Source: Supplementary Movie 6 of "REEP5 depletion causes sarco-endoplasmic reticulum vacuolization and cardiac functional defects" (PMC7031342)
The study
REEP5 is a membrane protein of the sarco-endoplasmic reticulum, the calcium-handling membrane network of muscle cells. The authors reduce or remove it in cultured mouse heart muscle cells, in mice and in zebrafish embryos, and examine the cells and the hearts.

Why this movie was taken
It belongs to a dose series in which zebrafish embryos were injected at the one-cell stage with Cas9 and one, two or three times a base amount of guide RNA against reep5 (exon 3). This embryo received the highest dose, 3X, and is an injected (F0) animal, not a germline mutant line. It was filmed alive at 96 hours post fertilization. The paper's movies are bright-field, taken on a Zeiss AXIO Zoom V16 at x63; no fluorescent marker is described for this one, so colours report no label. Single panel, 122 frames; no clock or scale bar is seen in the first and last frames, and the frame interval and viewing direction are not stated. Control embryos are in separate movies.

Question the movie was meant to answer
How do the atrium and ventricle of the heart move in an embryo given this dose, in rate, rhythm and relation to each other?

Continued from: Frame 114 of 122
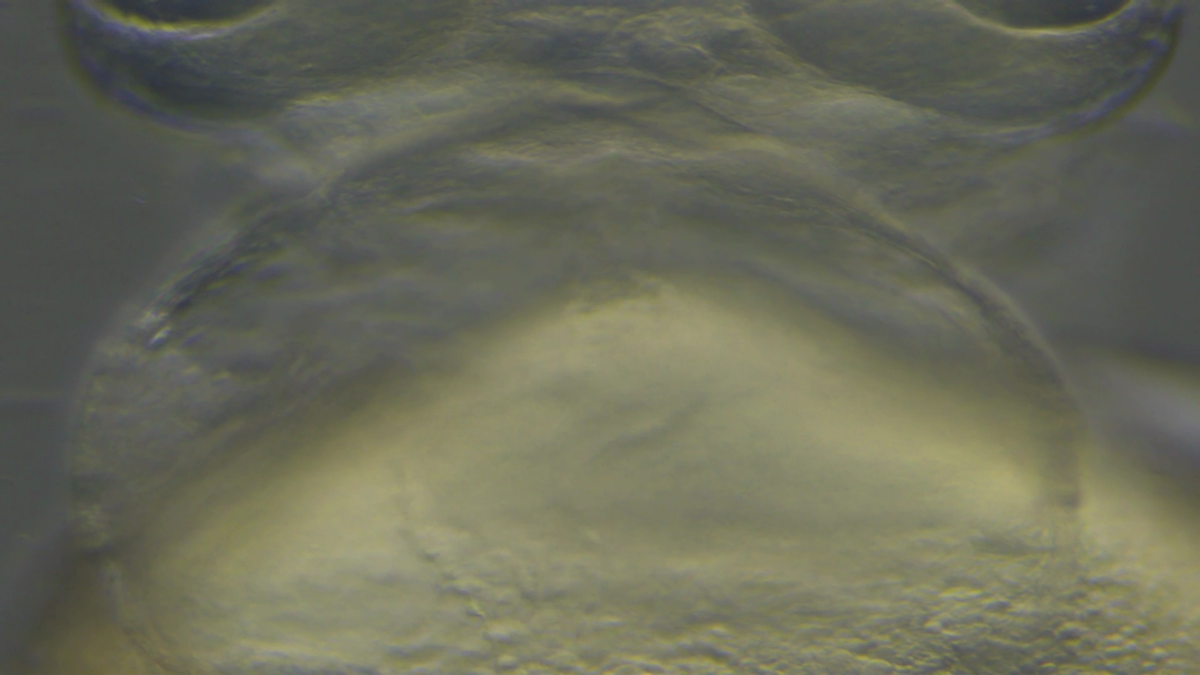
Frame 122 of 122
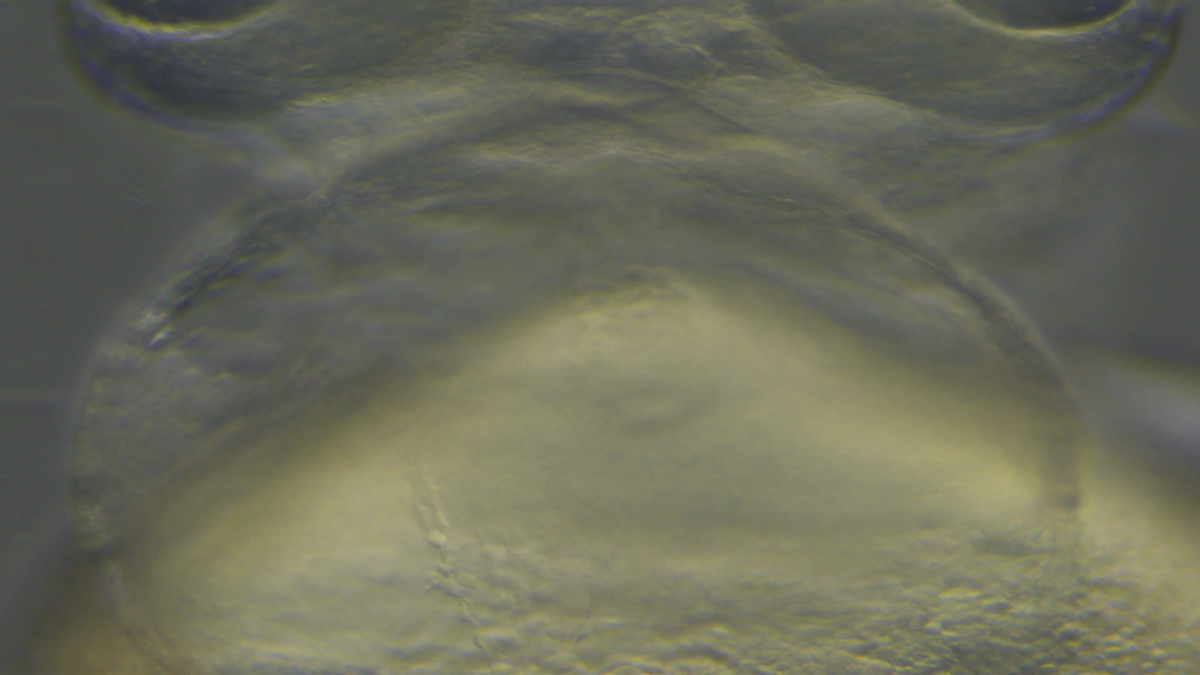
The heart completes one more beat and starts another, so contraction continues to the end of the movie. The upper atrial wall swings inward and then drifts back out while the front segment is held at its greatest displacement, with the fine line reappearing beside the patch. Shadow and patch then settle before the upper wall is fully out. Two frames after that outward posture the wall is upright again and the front segment is moving headward, about seven frames after the same stage of the previous beat. Shortening is still fast relative to refilling.

Across seventeen complete beats, this 3X embryo shows a steady atrial rhythm beside a swollen pericardium. The presumed ventricle moves once per atrial beat without a dropped or extra movement, but it narrows only slightly and never visibly fills first, so its motion could be weak contraction or mostly passive. Regular motion of the atrium therefore cannot exclude ventricular block or near-silence. Without a frame interval, visible blood flow or a control, rate, output and any REEP5-specific effect remain undetermined.

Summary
The larval heart normally works as two pumps in series: a venous-side pacemaker triggers the atrium, then the ventricle after a short delay. In this 3X embryo the moving tissue forms one continuous structure over the yolk: a broad yolk-side segment, probably atrium, leading into a smaller front segment, probably ventricle. Both move throughout the movie, in 17 complete beats of about seven frames, with no missed beat, pause or progressive slowing.

Each beat starts at the venous end of the atrial wall. The upper wall swings inward one frame later, then drifts outward over about five. The front segment starts with the upper wall, moves most in the next frame, is held for about three frames and returns. It narrows by only about 5 to 9 percent and does not swell first.

The pericardium is severely swollen from frame 1 and does not visibly change. No circulating blood can be made out.

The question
The movie answers this partly. Rhythm is clear: atrial and front-segment movements stay one-to-one, regular to within about half a frame. Rate is only about seven frames per beat. The frame interval is unknown, and the control movies contain repeated frames, so rates cannot be compared.

The relation of atrium to ventricle is abnormal rather than simply coupled. In the authors' 1X embryo, filmed in a similar view, the ventricle swells as the atrium contracts and then shrinks. Here that alternation is missing. The authors describe this embryo as having a slower heartbeat, an asynchronous rhythm and minimal ventricular contraction. Minimal contraction fits what is seen. Asynchrony as dropped or independent ventricular beats is not: the same analysis does find a threefold slower ventricular component in their morphant. Passive pulling of the front segment is not excluded, and chamber identities rest on position and shape.

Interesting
1. The lower atrial wall moves in while the upper wall is still moving out. This fits a contraction wave from the inflow, slow enough to be resolved, though tilting through focus could add to it. Confidence is moderate. High-speed imaging with a cardiac calcium reporter, in controls and each dose, would test it and would show whether the slow return reflects slow calcium removal.

2. Severe swelling coexists with a regular atrial beat and a front segment that barely changes size. A weak or nearly silent ventricle could explain poor circulation better than failure of the pacemaker. Confidence is moderate, since the segment is out of focus. Tracking red cells, measuring ventricular calcium and rescue with guide-resistant reep5 mRNA would separate this from malformation and injection toxicity.

3. The two segments lie nearly end to end. The heart might be stretched or poorly looped, with the swelling as cause or consequence. Confidence is low: the view is a projection, and the 1X heart looks similarly aligned. A myocardial reporter imaged in three dimensions from before swelling begins would show which comes first.

